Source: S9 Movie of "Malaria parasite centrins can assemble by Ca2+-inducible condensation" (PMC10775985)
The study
The authors purify centrins, small calcium-binding proteins found at centrosomes, from the malaria parasite and other species. They test in solution how these proteins respond to calcium, and examine centrin behaviour in living parasites.

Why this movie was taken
It is part of a comparison of centrins from distantly related single-celled eukaryotes. There are no cells in the field. The sample is a solution of recombinant 6His-tagged budding yeast (Saccharomyces cerevisiae) centrin, ScCdc31, at 200 µM in 50 mM BisTris, pH 7.1, at 37°C, with CaCl2 added to 2 mM. It is a single grey panel of transmitted light; no fluorescent marker is shown. Frames are 1 s apart, 21 frames in all; the delay between calcium addition and the first frame is not stated. The field is 10 x 10 µm; there is no printed clock or scale bar.

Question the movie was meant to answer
What, if anything, is visible in the Cdc31 solution in the presence of calcium, and does its shape, size or position change over time?

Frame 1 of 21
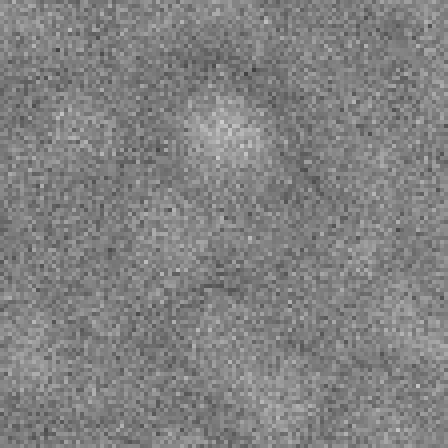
Yeast centrin Cdc31 is a small protein of the calmodulin family whose EF-hand loops bind calcium. In yeast cells it lies in the half-bridge of the spindle pole body, bound along Sfi1, and is needed to duplicate that structure. Here it has no partner, so anything that forms must come from Cdc31 molecules associating with one another. Three sites bind calcium, the weakest at tens of micromolar (PMC8622359), so 2 mM calcium should nearly fill them. In a Toxoplasma centrin, calcium exposes hydrophobic patches and drives self-assembly (PMC7465447). The experiment asks whether Cdc31 stays dissolved, condenses into liquid droplets that could drift, fuse or wet the glass, or forms irregular, solid-like aggregates.

The solution already contains one hazy body about 2 µm across with a darker surround, weak but well above the noise. Its lack of a sharp rim suggests that it is suspended out of focus; it could be a Cdc31 condensate or a contaminant. Several flatter patches, about a third as strong, are scattered around it. They could be protein on the glass or uneven background, and whether they and the hazy body stay put or move will help separate these readings.

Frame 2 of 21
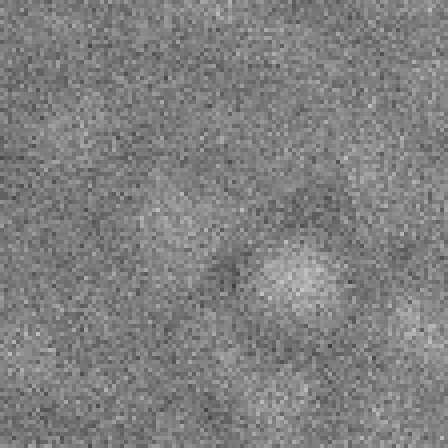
The Cdc31 solution probably contains at least one freely suspended body. The hazy patch has vanished from its first position, leaving nothing above background, and a similar one, nearly 2 µm across with a darker surround, now lies about 3.6 µm away at a site that was empty. The weaker patches elsewhere stay put. One object moving is the simplest reading, although one body leaving focus as another enters would look the same.

A 2 µm sphere in water at 37°C would typically diffuse only about 1 µm in a second. The step therefore suggests either a smaller body, its image spread by defocus, or fluid flow carrying it. A Cdc31 condensate drifting above the glass would behave this way; in the same study's recording of human centrin 2, hazy mobile bodies like this come into focus as droplets. A contaminant is not excluded, and one step cannot separate diffusion from flow. No growth, fusion or sharp edge is visible yet.

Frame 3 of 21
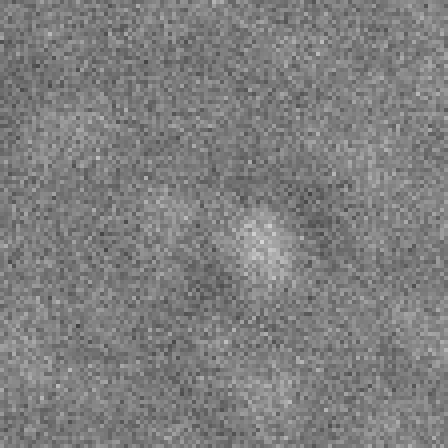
A single suspended body is now the better explanation, because the patch persists and has moved only about 1.1 µm, less than its own width. This step is much shorter than the previous one, which argues against steady flow and fits the uneven steps of Brownian motion, though slowing flow, or a swap of bodies in the earlier interval, remains possible. A step this size is ordinary even for a 2 µm sphere in water at 37°C, so it does not by itself require the smaller body suggested earlier.

The body's image is narrower and more elongated, about 2.1 by 1.4 µm, flanked by darker zones. A change of focus, movement during the exposure or an irregular body turning could do this, so it is not evidence of a liquid droplet deforming. No second mobile body, fusion or growth is visible. The weaker patches keep their places. They could be Cdc31 material already lying on the glass or unrelated texture, so they cannot yet be counted for or against calcium-driven assembly.

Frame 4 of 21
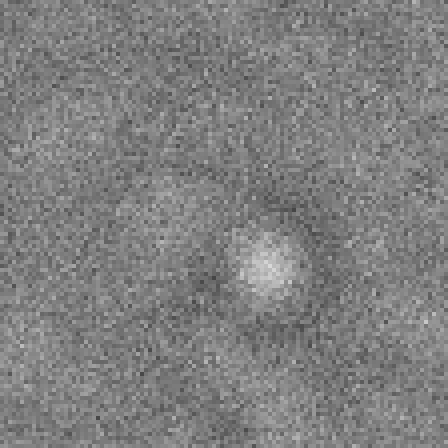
The Cdc31 solution's suspended body appears to be settling toward the focal plane. It has moved only about 0.4 to 0.5 µm, and its image has become brighter, rounder and more compact, about 1.4 by 1.2 µm, with a stronger and more complete dark ring. The steps have shortened from 3.6 to 1.1 to about 0.4 µm, so drag as it nears the glass is a good explanation, though ordinary Brownian variation and decaying flow remain possible after only three steps.

In the same study's human centrin 2 recording, droplets look like this as they reach the glass: a hazy mobile body sharpens into a compact bright spot ringed by dark. That makes a Cdc31 droplet a plausible identity. Brightening here probably reports focus rather than added protein, because the image is smaller, not larger, and its total contrast has hardly changed. Whether the body is liquid should show in what it does next: a wetting droplet would spread and flatten, a solid particle would keep its shape.

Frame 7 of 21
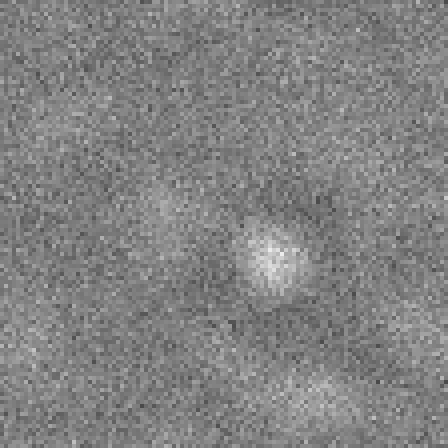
The suspended body is now strongly hindered and has probably reached the glass. It has made three successive steps of about 0.1 to 0.4 µm, with a net shift near 0.2 to 0.3 µm in 3 s, where a free 2 µm sphere in water would typically wander about 2 µm. A smaller body would wander further, and 200 µM of a small, dispersed protein should thicken the solution little. This weakens the earlier idea that ordinary diffusion alone explains its short steps.

The body is at its brightest and most compact of the recording so far, about 1.4 by 1.1 µm at its smallest, with a clear dark ring. A Cdc31 droplet that has just landed and is still rounded would look like this; it has not yet visibly spread, so a solid particle or contaminant remains possible. A second body has appeared about 3.2 µm away, clearly stronger than before at a site that was nearly empty a second earlier. It is probably another suspended body passing near the focal plane, so the first is not alone.

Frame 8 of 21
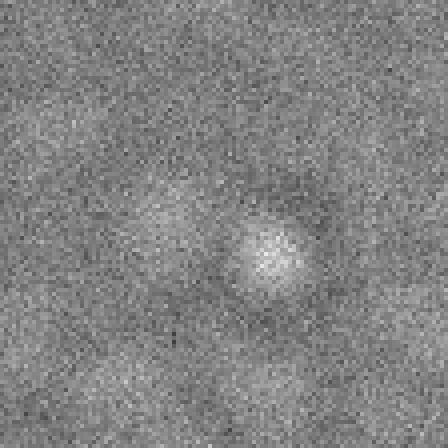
The main body remains held or strongly hindered: it has moved by no more than about 0.1 µm in this second, and its image is still compact, about 1.6 by 1.3 µm. That adds support for contact with the glass. It is marginally wider and dimmer than a second or two ago, too small a change on its own to show spreading of a Cdc31 droplet.

The second body has left its site, which returns to background level in one second, so it was a brief visitor and not a growing deposit. The weak patch about 1 µm from there was present before and has not moved. A new hazy patch has appeared roughly 4 µm from the visitor's last position, on the far side of it and well apart from the main body. The same body could have moved that far, as the main one did in its first step, or another may have come into focus. Several suspended bodies are therefore likely, of unproven composition, and no fusion is visible.

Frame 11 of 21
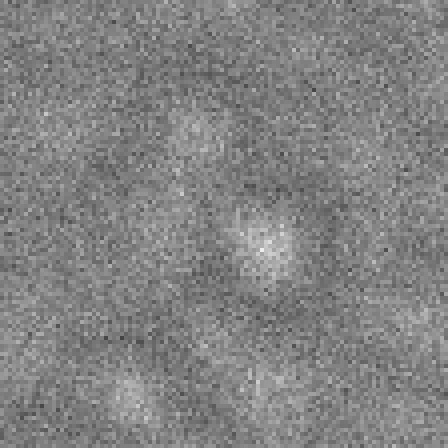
A second body has now landed in the Cdc31 solution. Where only a haze lay before, about 4.4 µm from the main body, a compact bright spot formed within the first second and then stayed within 0.1 to 0.2 µm per second. A droplet settling from above the focal plane onto the glass would look like this, repeating the main body's history; growth from dissolved protein is less likely, because the spot did not brighten further.

The main body stays put, with a net shift near 0.2 µm in 3 s, but it is losing its compact look: it is dimmer by about an eighth and slightly longer, about 1.6 to 1.9 µm. This could be the first flattening of a liquid droplet, or tilt or defocus. The weak patch beside it stays in place throughout. In the last second a separate diffuse body appears about 3 µm from the main one, presumably another suspended body near focus. Several bodies doing the same thing make Cdc31 condensates more plausible than one stray contaminant, but no calcium-free sample is shown and none have fused.

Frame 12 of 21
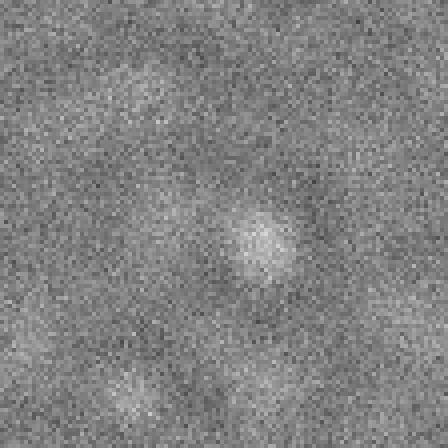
The bodies in the Cdc31 solution continue to behave in two ways. The main body and the second compact one, 4.4 µm away, each shift by less than 0.2 µm, so both remain held, probably on the glass. The diffuse body that appeared a second ago has moved about 1.7 µm. For one body, a step of that size fits free diffusion of something about 1-2 µm across or less, above the glass. Flow is not excluded, because attached bodies would not report it, and neither is a swap of bodies. The weak patch beside the main body has not taken part in this movement.

The main body keeps the broader, slightly elongated shape it has been acquiring, about 1.8 by 1.3 µm, and does not regain its earlier brightness. That is more in keeping with a slow change of the body, such as a droplet flattening, than with a flicker of tilt, but the change over one second lies within the scatter between frames. None of the bodies fuse.

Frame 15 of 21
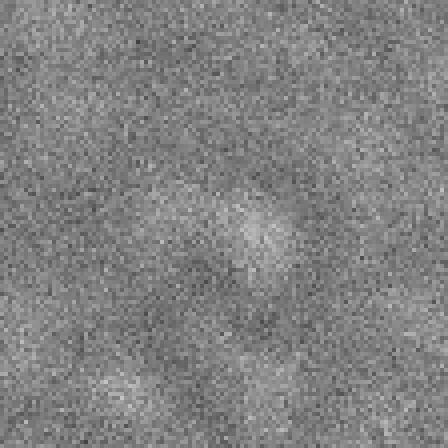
The main body is spreading where it sits, as expected of a liquid Cdc31 droplet wetting the glass. In these 3 s its peak contrast falls by about a quarter, its image lengthens to about 2.2 by 1.4 µm, and its dark ring weakens, while it stays within about 0.2 µm of its place. The weak patches keep their contrast and the second body fades only slightly, so a focus drift common to everything on the glass does not explain this. Loss of protein from the body alone, or its own change of height, is not excluded. Human centrin 2 droplets filmed in the same study dim and widen in place in the same way within about 10 s of landing.

The main body's edge now reaches the weak patch about 2 µm away, and the dark gap between them has filled to an intermediate level. If that patch is material already flattened on the glass, the two may be joining, but defocused images overlap easily and no single body has formed. The diffuse mobile body shifted about 0.7 µm and was then lost, probably leaving focus or the field.

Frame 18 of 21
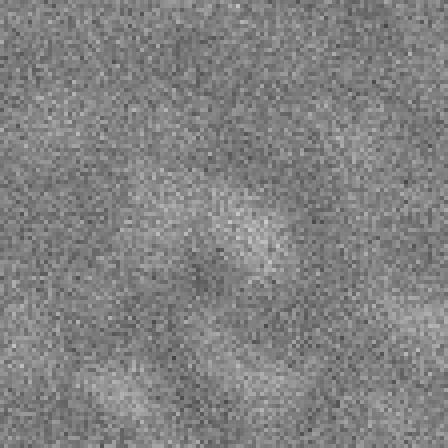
The main body goes on flattening in place. Its contrast is now little more than half its peak value and its image has lengthened to about 2.5 by 1.4 µm, without recovering its compact form, so this is a lasting change and fits a Cdc31 droplet wetting the glass better than passing shifts of focus. The second body also stays held and is somewhat weaker and broader than when it landed, a smaller change that fits the same process less securely.

The main body, the second one and a broader patch about 3 µm from the main body look stretched along roughly the same diagonal. Separate droplets would not be expected to share one direction, so an optical asymmetry may exaggerate the length, and elongation is weaker evidence for wetting than the dimming and spread. The broad patch strengthened briefly and returned to its usual level.

The weak patches and the held bodies shift together by about 0.2 to 0.3 µm relative to early frames, as things on the same drifting slide would. The patches therefore lie on or near the glass and are not an illumination or camera pattern; they may be Cdc31 material that settled earlier.

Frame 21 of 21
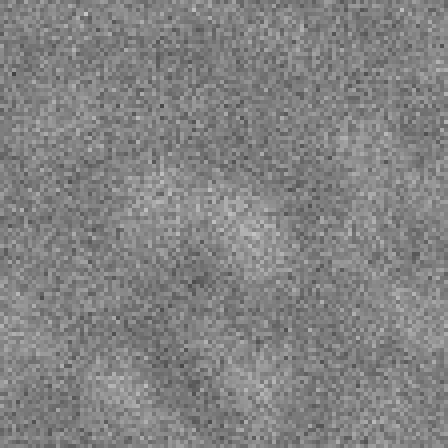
The main body ends the recording as a dim, broad patch, at about half its peak contrast and roughly twice its most compact length, though part of that length comes from blending with its neighbour. Its site was empty at the start, so it arrived from solution, was held and then flattened. In the last frame it, the second body and the weak patches look alike in contrast and size. This suggests that the persistent patches are Cdc31 droplets that landed and spread before filming, although ordinary deposits on the glass remain possible.

The weak patch beside the main body separates for a moment and then blends with it again. That reversal leaves fusion unproven. The second body is also broad and weak, and both bodies keep their places apart from the slow shift of the whole slide and a slight creep of the main one.

Over these 20 s calcium-treated Cdc31 probably forms a few small droplets that settle and wet the glass. What fraction of the protein they hold, and whether they need calcium, cannot be read from this movie.

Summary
Cdc31 is a calmodulin-family protein whose EF-hands bind calcium. In yeast it works along Sfi1 at the half-bridge of the spindle pole body. Here it is alone, so only self-association could build a visible body. It has three calcium sites, the weakest binding at tens of micromolar (PMC8622359), so 2 mM calcium should nearly fill them.

A hazy body about 2 µm across is present at 0 s. At 1 s a similar one lies 3.6 µm away; its steps then shorten to about 1.1 and 0.4 µm, and by 3 to 6 s it is held, bright and compact, about 1.4 µm across with a dark ring. From then on it dims to about half and broadens to roughly 2.5 µm in length while staying almost in place. A second body lands at 8 s about 4.4 µm away and also weakens and broadens, less clearly. Other hazy bodies pass briefly. Several weak patches persist throughout and shift slightly together with the slide. The simplest reading is that small Cdc31 droplets settle on the glass and wet it, joining patches left by earlier ones.

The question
With calcium, the movie shows small bodies that change position, then shape. The main one arrives from solution, is caught at the glass, and flattens: its contrast falls by half while its image lengthens from about 1.4 to 2.5 µm. The weak patches keep their contrast, so a general loss of focus does not explain this. In the same study, human centrin 2 droplets make the same passage from hazy and mobile, to compact and ringed, to dim and spread within about 10 s, and a Chlamydomonas centrin droplet also fades and broadens. Surface wetting by a liquid Cdc31 condensate is therefore the best answer. Fusion is not shown: the main body's edge meets a neighbouring patch, separates and blends again. The bodies are fainter and smaller than the well-rimmed droplets in the companion Trypanosoma and Chlamydomonas centrin recordings. Calcium dependence cannot be read here, because no calcium-free or chelated sample is shown.

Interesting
1. The main body slows from micrometre steps to near rest, then spreads. Landing and wetting explains both with one cause. Confidence is moderate; a change in that body's own height or partial dissolution would also dim it. Focus stacks at faster frame rates, on passivated and untreated glass, would test this.

2. The persistent patches resemble the main body at the end of its spreading, so they may be earlier droplets, already flattened. Confidence is low to moderate. Labelled Cdc31, with photobleaching recovery, would show whether they contain protein and stay liquid; a buffer-only control would show whether the glass alone has them.

3. Cdc31 may condense on its own, without Sfi1, so self-association could help concentrate centrin at the spindle pole body. Confidence is low for the cell, where its concentration and partners differ. Calcium-free protein, EGTA reversal, tag-free protein, EF-hand and N-terminal mutants, and added Sfi1 repeats, followed by turbidity and sedimentation, would test calcium dependence and how partner binding competes with condensation.

